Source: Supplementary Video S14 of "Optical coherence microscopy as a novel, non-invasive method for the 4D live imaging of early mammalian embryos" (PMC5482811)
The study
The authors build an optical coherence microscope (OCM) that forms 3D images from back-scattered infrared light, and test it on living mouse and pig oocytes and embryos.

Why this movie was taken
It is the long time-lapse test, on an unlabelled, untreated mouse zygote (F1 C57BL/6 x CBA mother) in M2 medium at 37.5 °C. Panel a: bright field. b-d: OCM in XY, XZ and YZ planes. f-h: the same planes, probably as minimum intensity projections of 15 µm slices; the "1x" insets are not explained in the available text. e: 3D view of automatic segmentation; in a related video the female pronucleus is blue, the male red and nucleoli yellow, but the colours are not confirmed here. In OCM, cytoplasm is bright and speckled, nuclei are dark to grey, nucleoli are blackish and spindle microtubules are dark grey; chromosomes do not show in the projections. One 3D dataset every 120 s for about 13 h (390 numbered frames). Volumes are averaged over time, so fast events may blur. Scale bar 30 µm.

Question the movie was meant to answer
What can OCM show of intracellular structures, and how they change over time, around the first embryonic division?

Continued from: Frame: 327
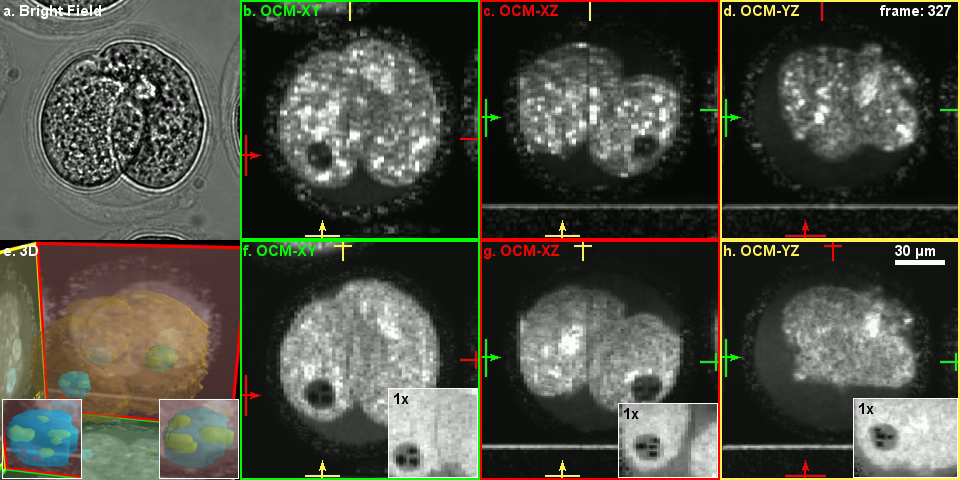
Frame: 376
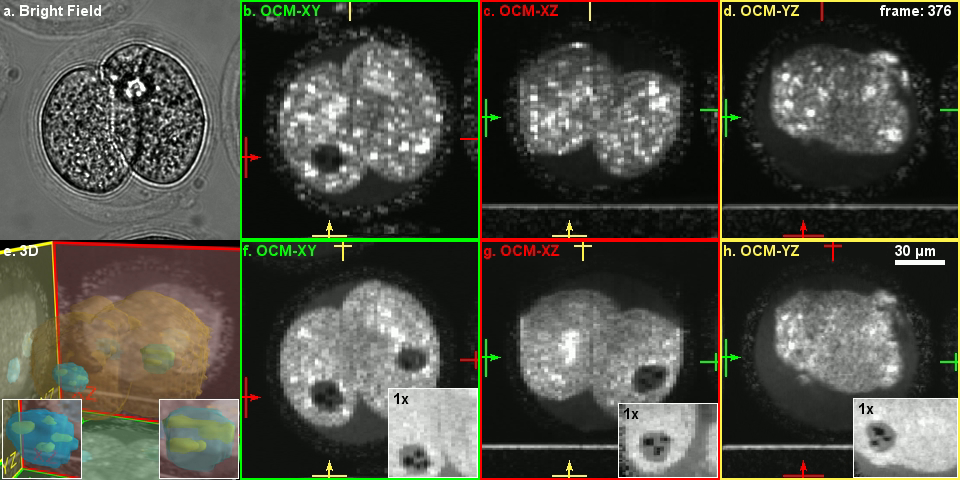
The two blastomeres remain in interphase over these 98 minutes. Both nuclei keep sharp borders and separate, dark nucleolus precursor bodies, with only slight further enlargement in the better-resolved one, so early swelling has probably slowed. At nearly four hours after cleavage they are probably in S phase. From other work, major activation of the embryonic genome follows later in the two-cell stage, with rRNA synthesis starting on the surface of these bodies, but scattering contrast cannot report transcription.

The main change is a slow rearrangement. The second nucleus rises a few micrometres in XZ and gradually enters the XY projection from about a third of the way through, until both nuclei are clear there. One sister also shifts along their contact, so the upper notch deepens in bright field. The pair therefore probably keeps rotating or sliding within the zona, carrying the nuclei, although cytoskeletal nuclear movement could contribute. Organelles remain excluded from both nuclei, with no sign of envelope breakdown or spindle assembly.

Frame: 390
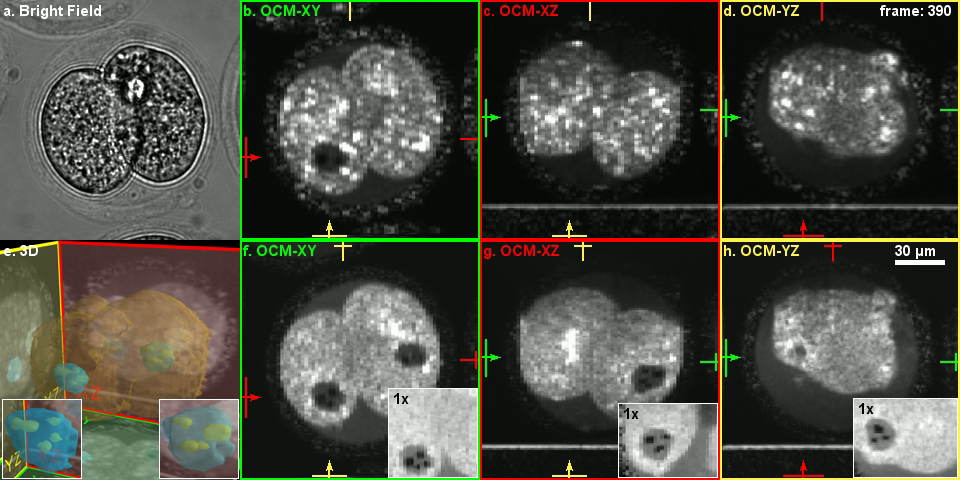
The two blastomeres remain in interphase to the end of the recording, about four hours after cleavage. Over these 28 minutes both nuclei keep nearly the same size and sharp, organelle-free borders, so import, decondensation and swelling are now too slow to resolve. Several dark nucleolus precursor bodies persist in the better-resolved nucleus. In the other, the segmented ones change from elongated bands to separate, rounder bodies late in the interval. They may be moving slightly or rounding up, but small, closely spaced bodies could also merge or separate through thresholding and averaging.

One nucleus begins to graze the YZ projection, and the contact between the sisters looks slightly different in bright field, consistent with the slow sliding or rotation continuing. No spindle or furrow forms, as expected since the second mouse cell cycle, with its long G2, usually lasts most of a day. Scattering contrast has thus followed envelopes, nucleoli, spindle and cytokinesis through one division, while chromosomes and DNA replication remain inferred.

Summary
In the zygote, two pronuclei keep the parental genomes apart until mitosis, when a spindle divides them and cytokinesis makes two blastomeres. Both pronuclei stay intact, side by side, for almost 5 h. They swell by about 10% in section as their nucleolus precursor bodies disappear, between about 4.6 and 4.9 h, probably as CDK1 activity rises. Within roughly the next 20 min the pronuclei collapse and merge into one smaller organelle-free region, so their envelopes have broken down, and the cell surface turns smooth and round. A compact oval, most likely the spindle, is established by about 5.8 h, ringed by strongly scattering organelles. It stretches slowly from about 30 to 39 µm, then faster to 44 µm near 8.0 h, and splits into two lobes by 8.2 h as anaphase proceeds, about 3 h after envelope breakdown. A furrow indents by 8.4 to 8.5 h and separates two similar-sized blastomeres by about 8.7 h, while the spindle remnants shrink. Round daughter nuclei, 11-12 µm wide, are recognisable by 9.2 h, and nucleolus precursor bodies in both by 9.7 h. The blastomeres then remain in interphase to 13 h, their nuclei reaching about 17 µm while the pair shifts within the zona.

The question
The movie answers it clearly for large compartments and partly for the division mechanism. OCM resolves pronuclei and nucleoli (frame 1), their loss and the merged spindle region (frames 132–197), lobe separation (241–247), furrowing (254–266), and nuclear and nucleolar reformation (276–390). It also gives their order and approximate timing in one unlabelled embryo that keeps developing to the end. Each OCM volume appears to pool about 20 min, so abrupt steps look slower than they are and OCM shows the cell elongating before bright field does.

Chromosomes, DNA replication, microtubule polarity and envelope closure stay inferred. "Spindle" rests on organelle exclusion, shape and timing. It is supported by the study's own oocytes, where a similar dark gap sits at the chromosomes of an intact spindle and is not evident after nocodazole. Dual spindles, the exact start of anaphase and abscission cannot be judged. Telophase nuclei and residual spindle are briefly indistinguishable (frames 260–266). One embryo cannot show variability or prove the imaging harmless.

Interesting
Mitosis takes about 3 h from envelope breakdown to anaphase, against 90 to 120 min usually reported for mouse zygotes [PMC5575289]. The delay is clear despite the averaging; its cause is a guess (slow chromosome alignment with an active checkpoint, or medium and imaging). Unimaged sister zygotes in the same medium, and a checkpoint inhibitor, would test it.

Strongly scattering organelles form a rim around the spindle (frame 197), spread out during cytokinesis (260), then gather again into a patch beside the cell contact, which in one blastomere grows denser from 276 to the end. Other work finds mitochondria and ER around the first spindle, helping to share them between sisters [PMC12339001], so the rim is probably these; the later patch is unidentified. Mitochondrial and ER dyes with OCM would test both.

Segmentation marks nucleoli consistently in one daughter nucleus before the other (276–291). The sisters may differ slightly in nuclear reassembly or cell-cycle timing. My confidence is low, because small bodies lie near the resolution limit. Nucleophosmin and histone reporters in many embryos would show whether the lag is real.

A refractile body, faint in bright field at frame 1 and prominent by 197, lies over the small surface body with a weakly scattering centre in XZ, so it is probably the second polar body. It lies near the blastomere contact by 390, perhaps settling into the cleavage groove or marking the division plane. Confidence in the link to the division plane is low: rotation could explain it. Polar body tracking or displacement would separate these.

